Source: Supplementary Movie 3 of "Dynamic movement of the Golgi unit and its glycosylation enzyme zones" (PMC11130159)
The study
The authors use tag knock-in and super-resolution microscopy in cultured cells to examine how the Golgi is organised, how its parts behave over time, and where glycosylation enzymes sit within it.

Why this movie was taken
Nocodazole depolymerises microtubules and disperses the Golgi into small pieces. Here the drug has been washed out of a living human Caco2 cell, and the Golgi is filmed afterwards. The cell was electroporated with mNeonGreen-golgin-84 (green), a golgin the authors use to mark the rim of what they call Golgi units. Imaging is 3D time-lapse by SCLIM (spinning-disk super-resolution confocal), shown as a single-panel 3D rendering with x/y axes drawn in. One grid square is 2.95 µm; magnification differs between parts of the movie. Playback is 20x or 100x real time. The printed clock reads 0 in the first frame and 10 min in the last; it may not run continuously between segments. The interval between volumes and the delay after washout are not stated. Thick blue arrows mark Golgi units; thin white arrows mark events chosen by the authors.

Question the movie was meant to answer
How do the dispersed Golgi pieces behave, in shape, position and relation to one another, after nocodazole is removed?

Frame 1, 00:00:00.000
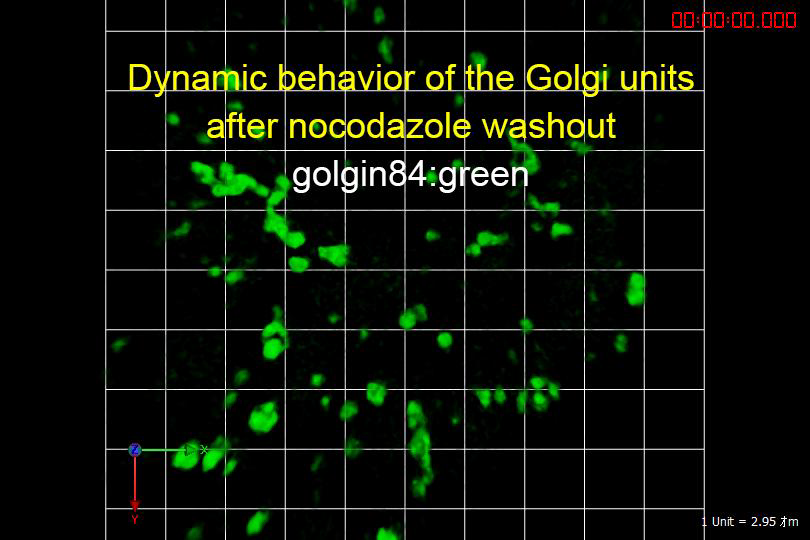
The Golgi of this Caco2 cell is still largely scattered, as nocodazole would leave it. In most mammalian cells, stacked cisternae are linked side by side into a ribbon near the centrosome, where dynein gathers Golgi membranes along microtubules and other microtubules grown from the Golgi itself help join the stacks. Without microtubules, the Golgi persists as separate ministacks, typically beside ER exit sites, that can still process and export cargo. Golgin-84 is a membrane-anchored coiled-coil tether that lines the rims of ministacks and looks like a ring when a stack is seen face-on [PMC6294550], so mNeonGreen here outlines the edges of Golgi units rather than their enzyme-filled interior.

Washout lets tubulin repolymerise, and the movie asks whether the units then move, change shape and reconnect, and whether each keeps its identity as they do.

At clock zero, dozens of golgin-84 bodies, mostly about 0.5–1.5 µm across, lie apart across some 25 µm with no single ribbon. A few are compound: a knobbly chain of units extends about 7 µm, another about 5 µm, and one body curves around a dim centre, as a rim marker would. The chains may be units already rejoining, or ribbon pieces that never fully dispersed; overlap in depth could also mimic contact. One frame, with an unknown delay after washout, cannot decide.

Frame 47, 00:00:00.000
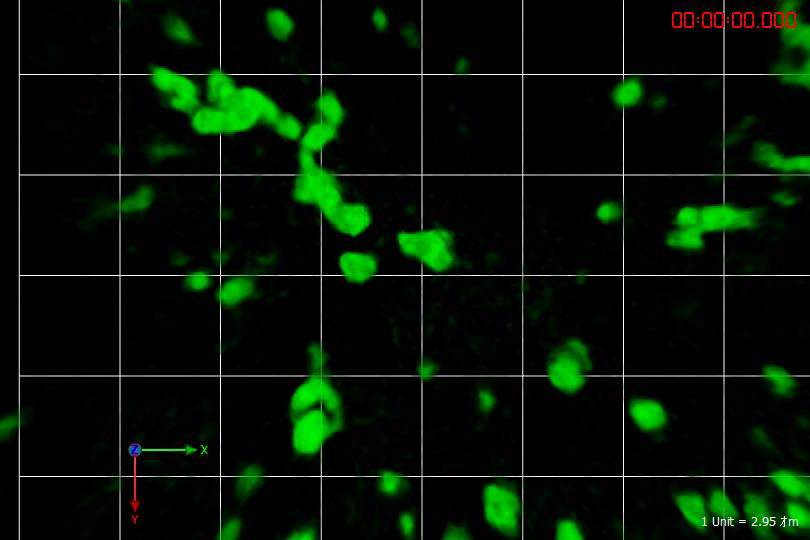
The Golgi has not moved on: the clock still reads zero, and the volume is only being enlarged and tilted, so nothing here is motion or regrowth. The tilt does show how the units are arranged in depth.

The long chain stays joined when viewed obliquely, with its bulky cluster, narrow neck and lower lobes still in line. This makes chance overlap in depth less likely, though abutting units and continuous membrane would look alike at this resolution. Two compact units just beyond its lower end remain separate, so neighbours can lie within a micrometre or so without merging.

The body with a dim centre opens into a clearer ring, with two thick lobes bridged by a thinner arc around an unlabelled core. That fits golgin-84 on the rim of a unit roughly 1.5–2 µm across, with cisternal membrane lacking the tether probably inside; two curved units touching could also produce it.

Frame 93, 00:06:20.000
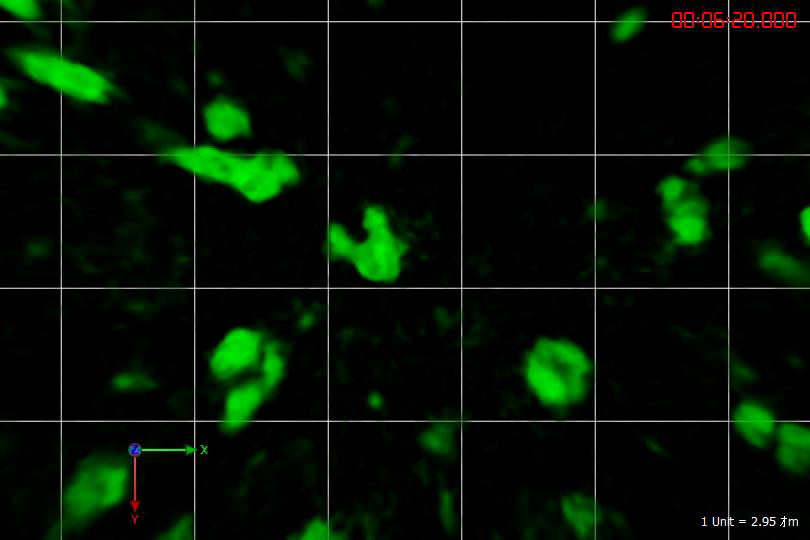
The Golgi units are remodelling and changing partners rather than steadily assembling into a ribbon. Within the first minute the long chain bends and comes away from the bulky cluster at its upper end, while a compact unit near its lower end touches it at 0:40 and is no longer separate at 0:50. From about 1:40 the chain thins into slender strands, and between 3:10 and 4:30 its bodies hang together only by thin links; by 4:50 the upper body is separate. The pieces then regroup and part again, leaving a short lobed cluster with a compact unit beside it. The earlier chain was therefore not a stable ribbon fragment, though links lacking golgin-84 could persist unseen.

The other compact unit opens and fills repeatedly. It shows a dim core by 0:10, is nearly filled from about 1:20, carries a thin hoop on one side by 3:30 and ends as a two-armed cup. The rim has probably deformed or opened, although rotation could contribute. Another unit now shows a ring about 1.4 µm across, probably a rim turned face-on.

The two-lobed ring shows its core only at times, as a slit that fills and reopens. Its distance from the compact unit reaches about 7 µm by 1:50 and then falls to about 4 µm, with more than 1 µm of approach in a single 10-second step near 3:00. Regrown microtubules and their motors probably pull on these membranes, but neither is labelled.

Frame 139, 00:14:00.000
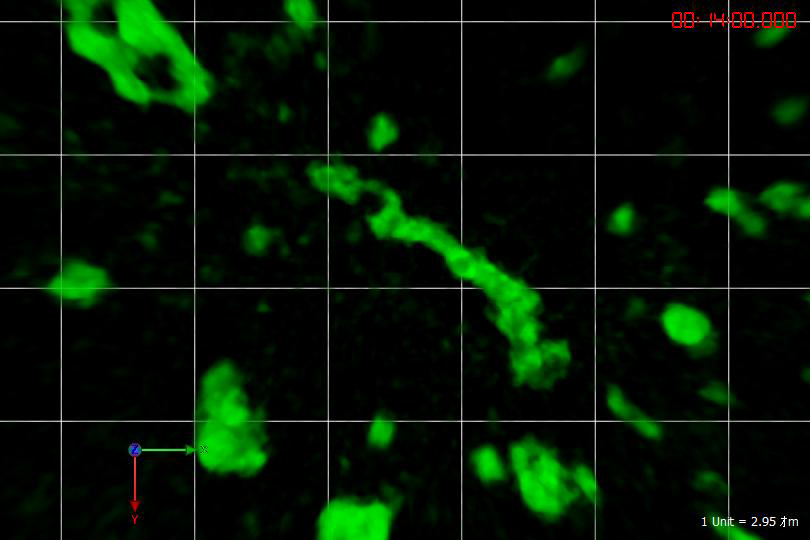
The Golgi units are now linking through tubules, letting go and linking again, with a longer chain as the net result. By 7:40 the elongated cluster has joined the cup-shaped unit, and a thin strand about 3 µm long ties that junction to the two-lobed ring. The strand carries golgin-84, so it is probably a tubule drawn from a rim. By 8:50 it is shorter and thicker; the elongated cluster has let go by 10:00, and by 11:00 ring and cup lie side by side as two open rims, as if reeled in.

The largest rearrangement follows within seconds. At 11:30 the cluster, the former cup and pieces of the ring are apart; at 11:40 they form one mass with a tail, and its golgin-84 signal is close to the sum of theirs, which favours joining over new membrane arriving. By 11:50 a smaller unit has come off, and it shows as a ring by 12:00. A thin strand reconnects it to the drawn-out mass by about 13:20, and by 14:00 the chain is about 8 µm long. Nearby, other units form a large loop.

This shifts my earlier reading toward ribbon assembly by trial contacts. Motors on regrown microtubules probably pull the tubules, with tethers and fusion proteins stabilising some contacts; a rim marker cannot show whether lumens are joined.

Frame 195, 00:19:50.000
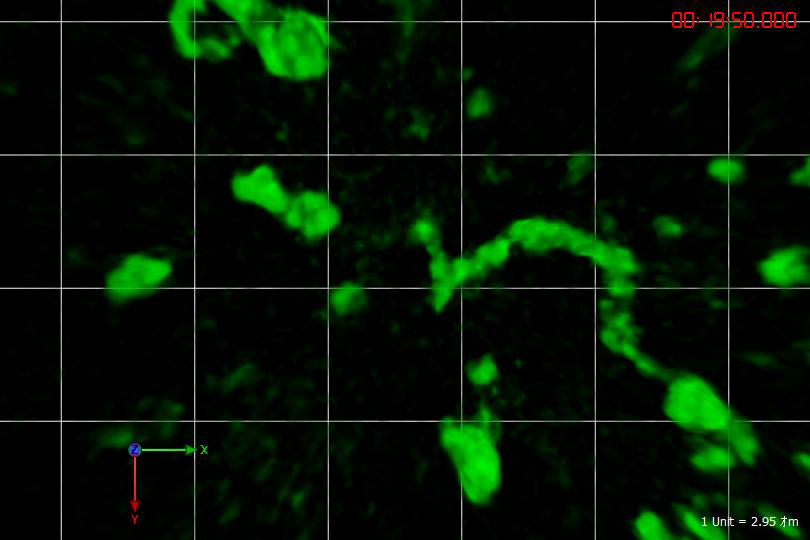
The Golgi units keep swapping partners, and the chain now gains a large unit at one end while losing and regaining membrane at the other. The 14:00 chain was not a settled ribbon: its lower tip is a separate ring by 14:20, touches the chain again near 14:40 and is off by 15:20 as a two-lobed body, while the upper end briefly bridges to a compact neighbour at 15:30. From 16:00 the detached body stretches toward the large unit below, and beaded golgin-84 signal spans the gap only intermittently until 17:20, when the link becomes continuous. At 19:50 it persists as a thin neck into a thicker, arched chain, about 10 µm long with the unit included.

At the opposite end, the chain's upper stretch thins and breaks away by 17:30, and then lies against a lobed cluster. At 18:50 a short piece sits between this cluster and the chain, and by 19:20 it belongs to the chain's end, so membrane has probably changed partners. A separate two-lobed body remains nearby at 19:50.

Several units shift together by roughly 1–2 µm, so whole-cell or cytoplasmic drift explains part of the displacement. The changing connections cannot be drift; they fit tubules that motors extend and tethers hold only sometimes. The large unit stays distinct after joining, suggesting linkage rather than full merging.

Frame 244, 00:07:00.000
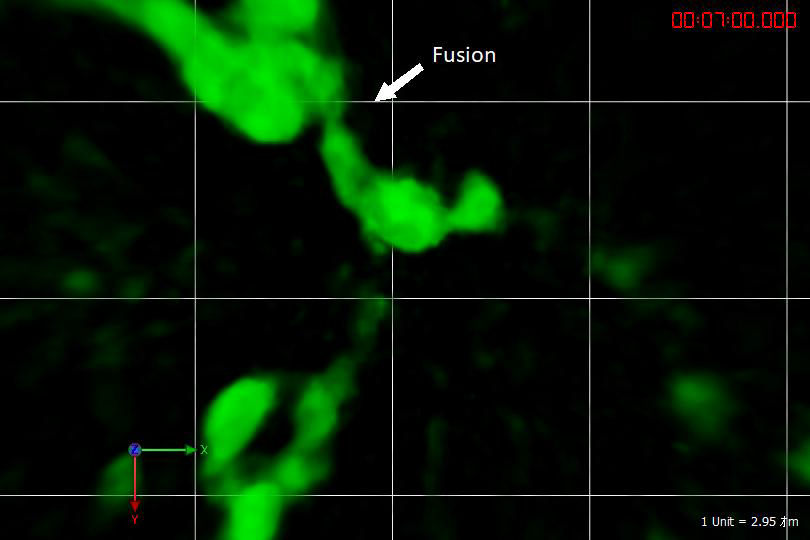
The Golgi units make contact by sending out arms that reach and withdraw before one connects. The clock has returned to 5:50 for a slower, enlarged replay, so this is not a later stage of recovery.

The cup-shaped unit's arm lies about 1–1.5 µm from the elongated cluster at 5:50. By 6:10 the unit has two arms, at 6:30 a stub faces the cluster, and by 6:40 an arm extends again. Faint golgin-84 signal already bridges the gap at 6:50, and it roughly doubles by 7:00 in the narrow neck that the authors call fusion. The cluster also reshapes and shifts within tens of seconds, so both partners contribute. Growth and retraction fit motors pulling rim membrane along regrown microtubules, with tethers probably catching the tip, though turning of the unit could mimic some arm changes. Continuous golgin-84 signal cannot separate fused membrane from tight tethering, and the cluster's detachment by 10:00, seen in the overview, shows that the link does not last.

Below, the two-lobed ring's thinner lobe sends up a dim, interrupted process nearly 2 µm long, ending short of the new junction. It probably becomes the strand seen at 7:40, supporting its origin as a rim tubule. A small dim body drifts in that gap from 5:50 and may be its outer piece.

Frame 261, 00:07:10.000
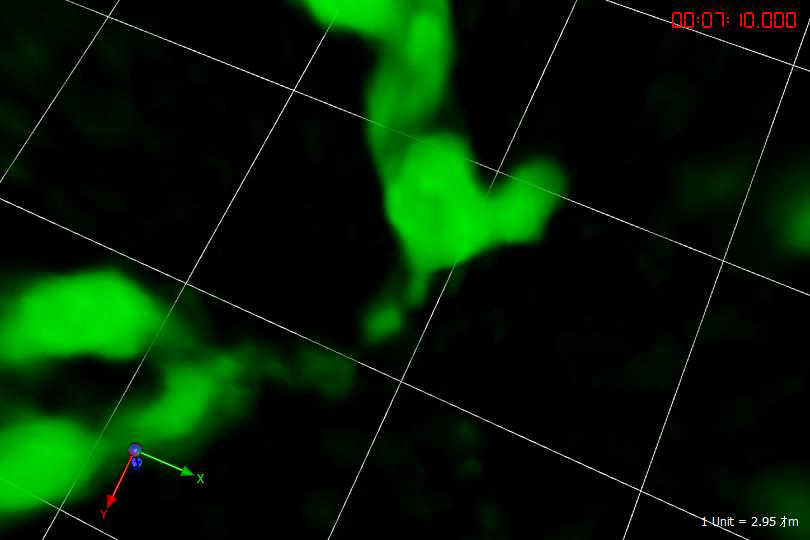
The cup-shaped unit keeps its new link and now also reaches toward the ring below. Golgin-84 signal in the neck roughly doubled between 6:50 and 7:00 and holds at 7:10, when the bridge is about 0.5 µm wide at its narrowest and broader along most of its length, with two bright margins along part of it. This favours membrane flowing into the contact over a brief touch. The margins could be golgin-84 on both edges of a flattened bridge, or two tubules side by side.

From its underside, the unit now carries a thin, bead-tipped process about 1 µm long, pointing at the process from the two-lobed ring. The clock then holds while the view tilts, and a gap of about 0.3 µm persists, so these two are not yet visibly joined. The ring's process also ends farther back than at 7:00, and the bead lies close to where its outer piece was, so that piece has probably passed to the cup-shaped unit. I therefore revise my earlier note: the 7:40 strand probably has contributions from both sides.

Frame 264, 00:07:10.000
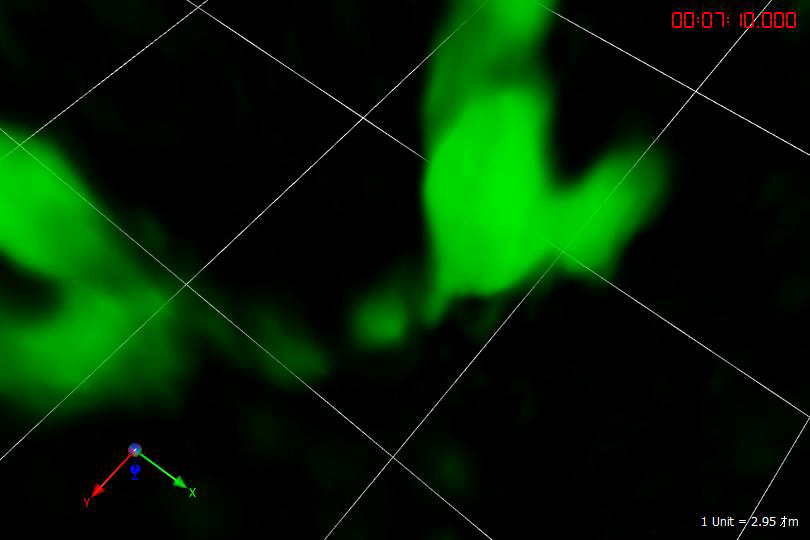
The Golgi units are unchanged here: the clock holds at 7:10 while the view tilts and enlarges, so no membrane has moved. The new angle does show that the cup-shaped unit's downward link is less complete than it looked. The unit ends in a short pointed stub, and the bead, about half a micrometre across, sits just beyond it across a dim gap of perhaps 0.2 µm. My "bead-tipped process" may therefore be a stub plus a separate small body, either a detached fragment or carrier, or a bead on a tubule too thin or too poor in golgin-84 to see.

The gap between the bead and the ring's dim process remains open from this angle, so it is not an accident of one viewpoint. That process continues from the upper end of the ring's thinner lobe, as at 7:00, which fits a tubule drawn from a rim. The 7:40 strand could thus be assembled from three pieces: stub, bead and process.

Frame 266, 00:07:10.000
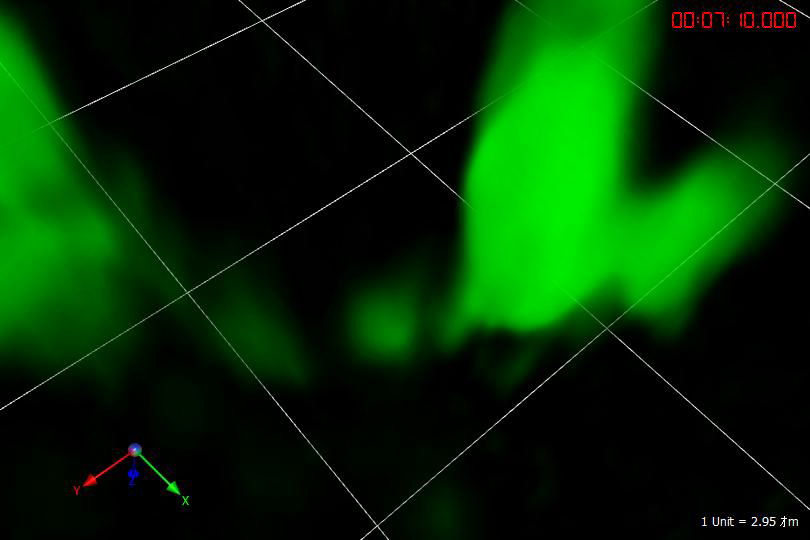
The Golgi units have not changed: the clock still holds at 7:10 and only the viewpoint tilts and enlarges. The cup-shaped unit's apparent stretching and the closing of the ring's dim centre come from the oblique view, not from membrane reshaping.

The stub, bead and ring's process remain distinguishable. Between stub and bead the golgin-84 signal falls to about half the stub's but not to background, whereas about 0.3 µm of near-background separates bead from process. Blur tends to fill such gaps, so the second one strengthens the view that no continuous golgin-84-rich link exists yet. It does not exclude a fine tubule lacking golgin-84, and a free carrier would look the same as a bead on such a tubule.

Beside the stub, the unit's underside also bears a very faint strand about half a micrometre long. It may be a second rim tubule, which would mean the unit probes from more than one point, but its signal is close to background.

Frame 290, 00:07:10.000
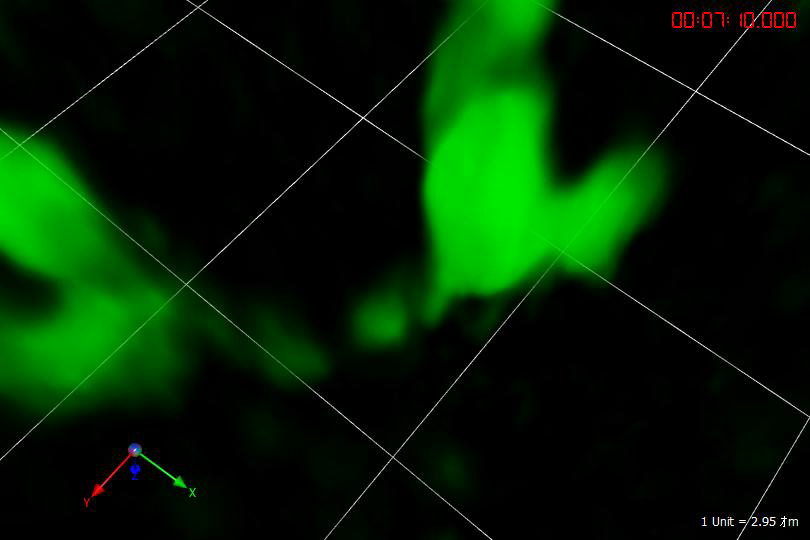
The Golgi units have not changed: the clock still holds at 7:10 while the view swings round and returns, so the apparent broadening of the cup-shaped unit and its side lobe is perspective. The swing does bear on the forming link. Seen more from the side, the stub lengthens into a dim, knobbly strand that nearly reaches the bead, with only a faint narrowing between them. This moves me partway back toward a beaded tubule drawn from the unit's rim, although the second faint strand lining up behind the gap, or blur in depth, could also fill it.

The gap between the bead and the ring's process narrows in some views but never clearly closes, so that is probably where the link is still missing. The process itself looks broad and dim from the side, so it may be a flattened or looped membrane rather than a simple tubule.

In the bridge to the elongated cluster, two bright margins still flank a dimmer slot, consistent with two rim edges or paired tubules.

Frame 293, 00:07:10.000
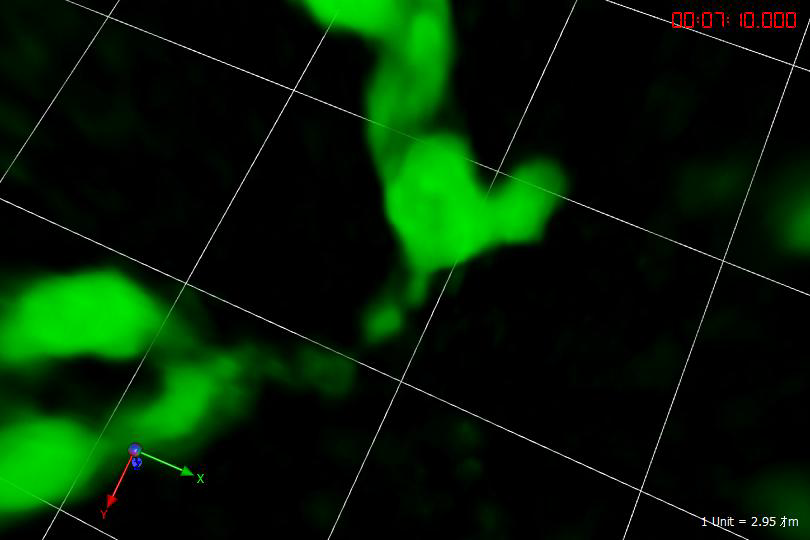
The Golgi units have not changed: the clock still holds at 7:10 and the view only turns and pulls back, so the ring's dim centre opens by perspective. The new angle does refine how its rim is built. The thinner lobe appears as an arc of moderate golgin-84 signal, foreshortened here, with dimmer stretches separating it from the two thick lobes. The dim process leaves from its end. Golgin-84 is therefore unevenly distributed around the rim, or the ring is several smaller units set side by side; one label cannot separate these.

The process, a little over 1 µm long, looks lumpy with dim spots, more like a flattened or looped membrane than one smooth tubule. The stub and bead lie almost touching, while roughly 0.3 µm still separates bead from process, so the missing link probably remains on the ring's side.

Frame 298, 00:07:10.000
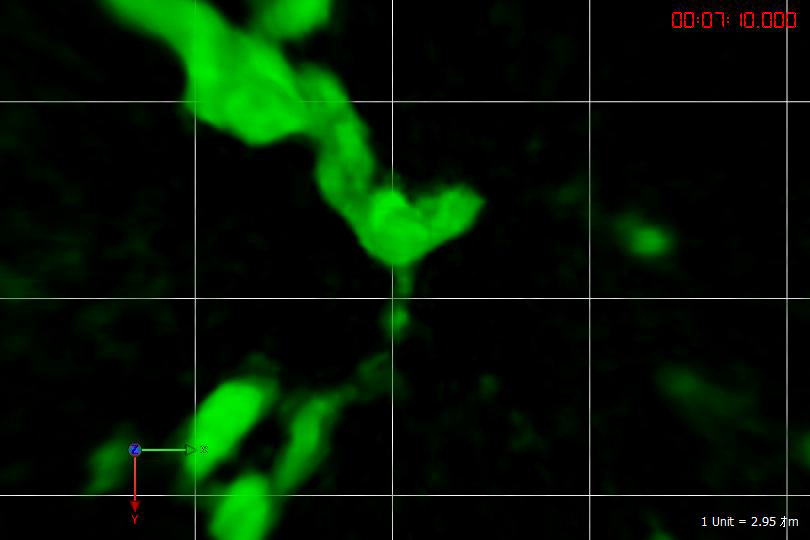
The Golgi units have not changed: the clock still holds at 7:10 and the view only returns to face-on and pulls back, so the ring's apparent narrowing is not remodelling. Face-on, the ring's thinner lobe shows its full length: a slender arc roughly 1.5 µm long, facing the thick lobe across the unlabelled core. The process leaves from its upper end. Signal between that end and the thick lobe is weak, so the rim may be open there or simply poor in golgin-84.

The stub, bead and process line up along a gentle curve spanning the roughly 2 µm between the two units, with the gap of about 0.3 µm below the bead still unfilled. Such alignment would suit membrane drawn along a shared microtubule, or a tubule too thin to resolve throughout, but no track is labelled.

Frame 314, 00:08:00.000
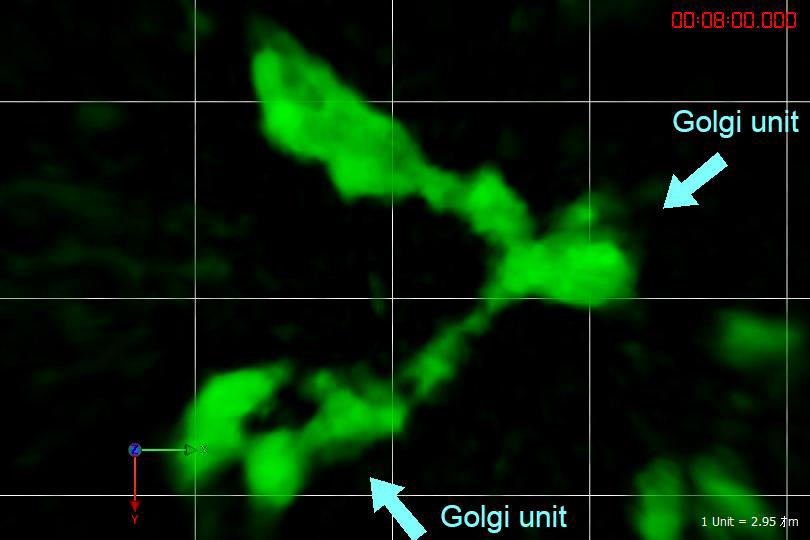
The Golgi units complete their link, but the gap changes place before it closes. By 7:20 the cup-shaped unit's stub and bead are gone, and a faint strand rises from the ring to just short of the unit. At 7:30 the unit carries a strand instead and the gap is back on the ring's side, so my picture of stub, bead and process simply joining end to end was too simple. Membrane may change hands, or stretches of one fine tubule may be too poor in golgin-84 to see. By 7:40 a faint continuous strand about 3 µm long connects them at the place the authors mark as fusion from 7:30.

At 7:50 golgin-84 gathers into a compact body about 0.7 µm across near the ring. The faint necks beside it are no weaker than the 7:40 strand, so this looks like redistribution along the link rather than a break. By 8:00 the strand is thicker and lumpier, probably gaining rim membrane.

Meanwhile the unit shifts by about 2.5 µm, and the attached end of the cluster moves with it, while the ring's thick lobe stays nearly in place, so drift alone cannot explain it. Motors probably pull one side, stretching the ring's thinner arm into the link while each unit remains distinct.

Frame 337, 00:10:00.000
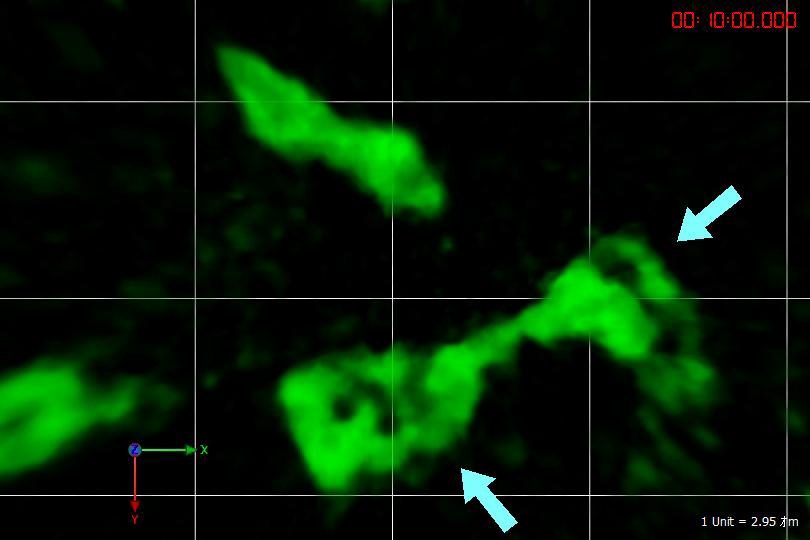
The Golgi units keep one link and break the other, so connections at the same unit have independent fates. The strand to the ring stays faint through 8:20, about doubles in golgin-84 signal by 8:30, and then persists as a thicker bridge roughly 1–1.5 µm long. The ring's scattered lobes close up around an unlabelled core again, so the ring was not permanently consumed in making the link.

The elongated cluster's junction weakens and recovers before it fails: thin at 8:20, broad by 8:40, thin at 9:30, stronger at 9:40, a stretched neck at 9:50 and gone by 10:00. The final break therefore takes no more than about 10 seconds. Cluster and unit each move roughly half a micrometre apart in opposite directions, leaving a gap of nearly 2 µm, which suggests tension, probably from motors pulling the neck until it breaks, though weakened tethering could also release it. The ring is stretched along its bridge at 9:40 but has already shortened at 9:50, before the break, so its shape does not simply report release of that load.

The cup-shaped unit's far side forks at 9:20, then shows a thin loop there, probably rim reopening.

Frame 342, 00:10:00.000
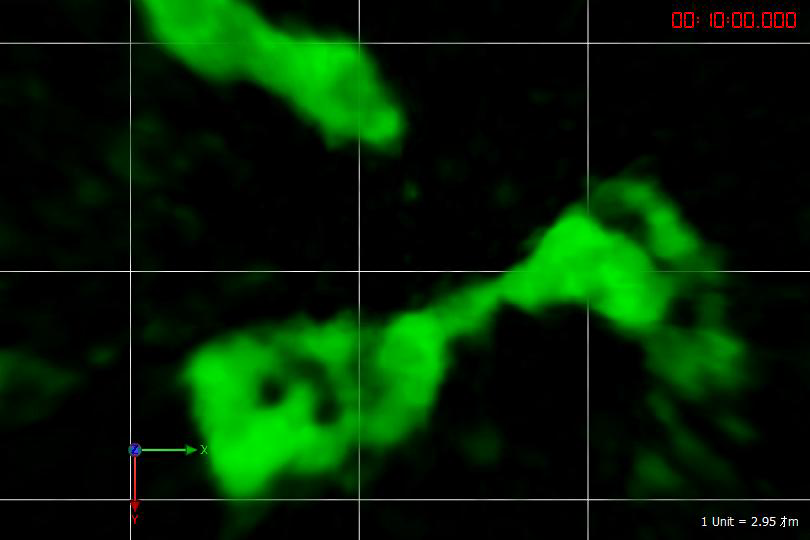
The Golgi units have not changed: the clock holds at 10:00 and the view is only being enlarged. The two units the authors mark remain distinguishable on either side of a continuous bridge about 1 µm long and 0.4–0.5 µm wide, so linkage has not erased their identities.

The enlargement corrects my description of the ring's single unlabelled core. It contains two holes, each about 0.3 µm across, joined by a dim curved band around a tongue of golgin-84. The rim is probably folded inward, or several small rims overlap. A dimmer zone separates this part from the lobe carrying the bridge, so the roughly 3.4 µm body may be more than one unit pressed together.

On the cup-shaped unit's far side, thin arcs enclose two dim pockets, fitting a looped rim. No strand crosses the gap to the detached cluster; a faint speck there could be a remnant of the broken neck, but is barely above background.

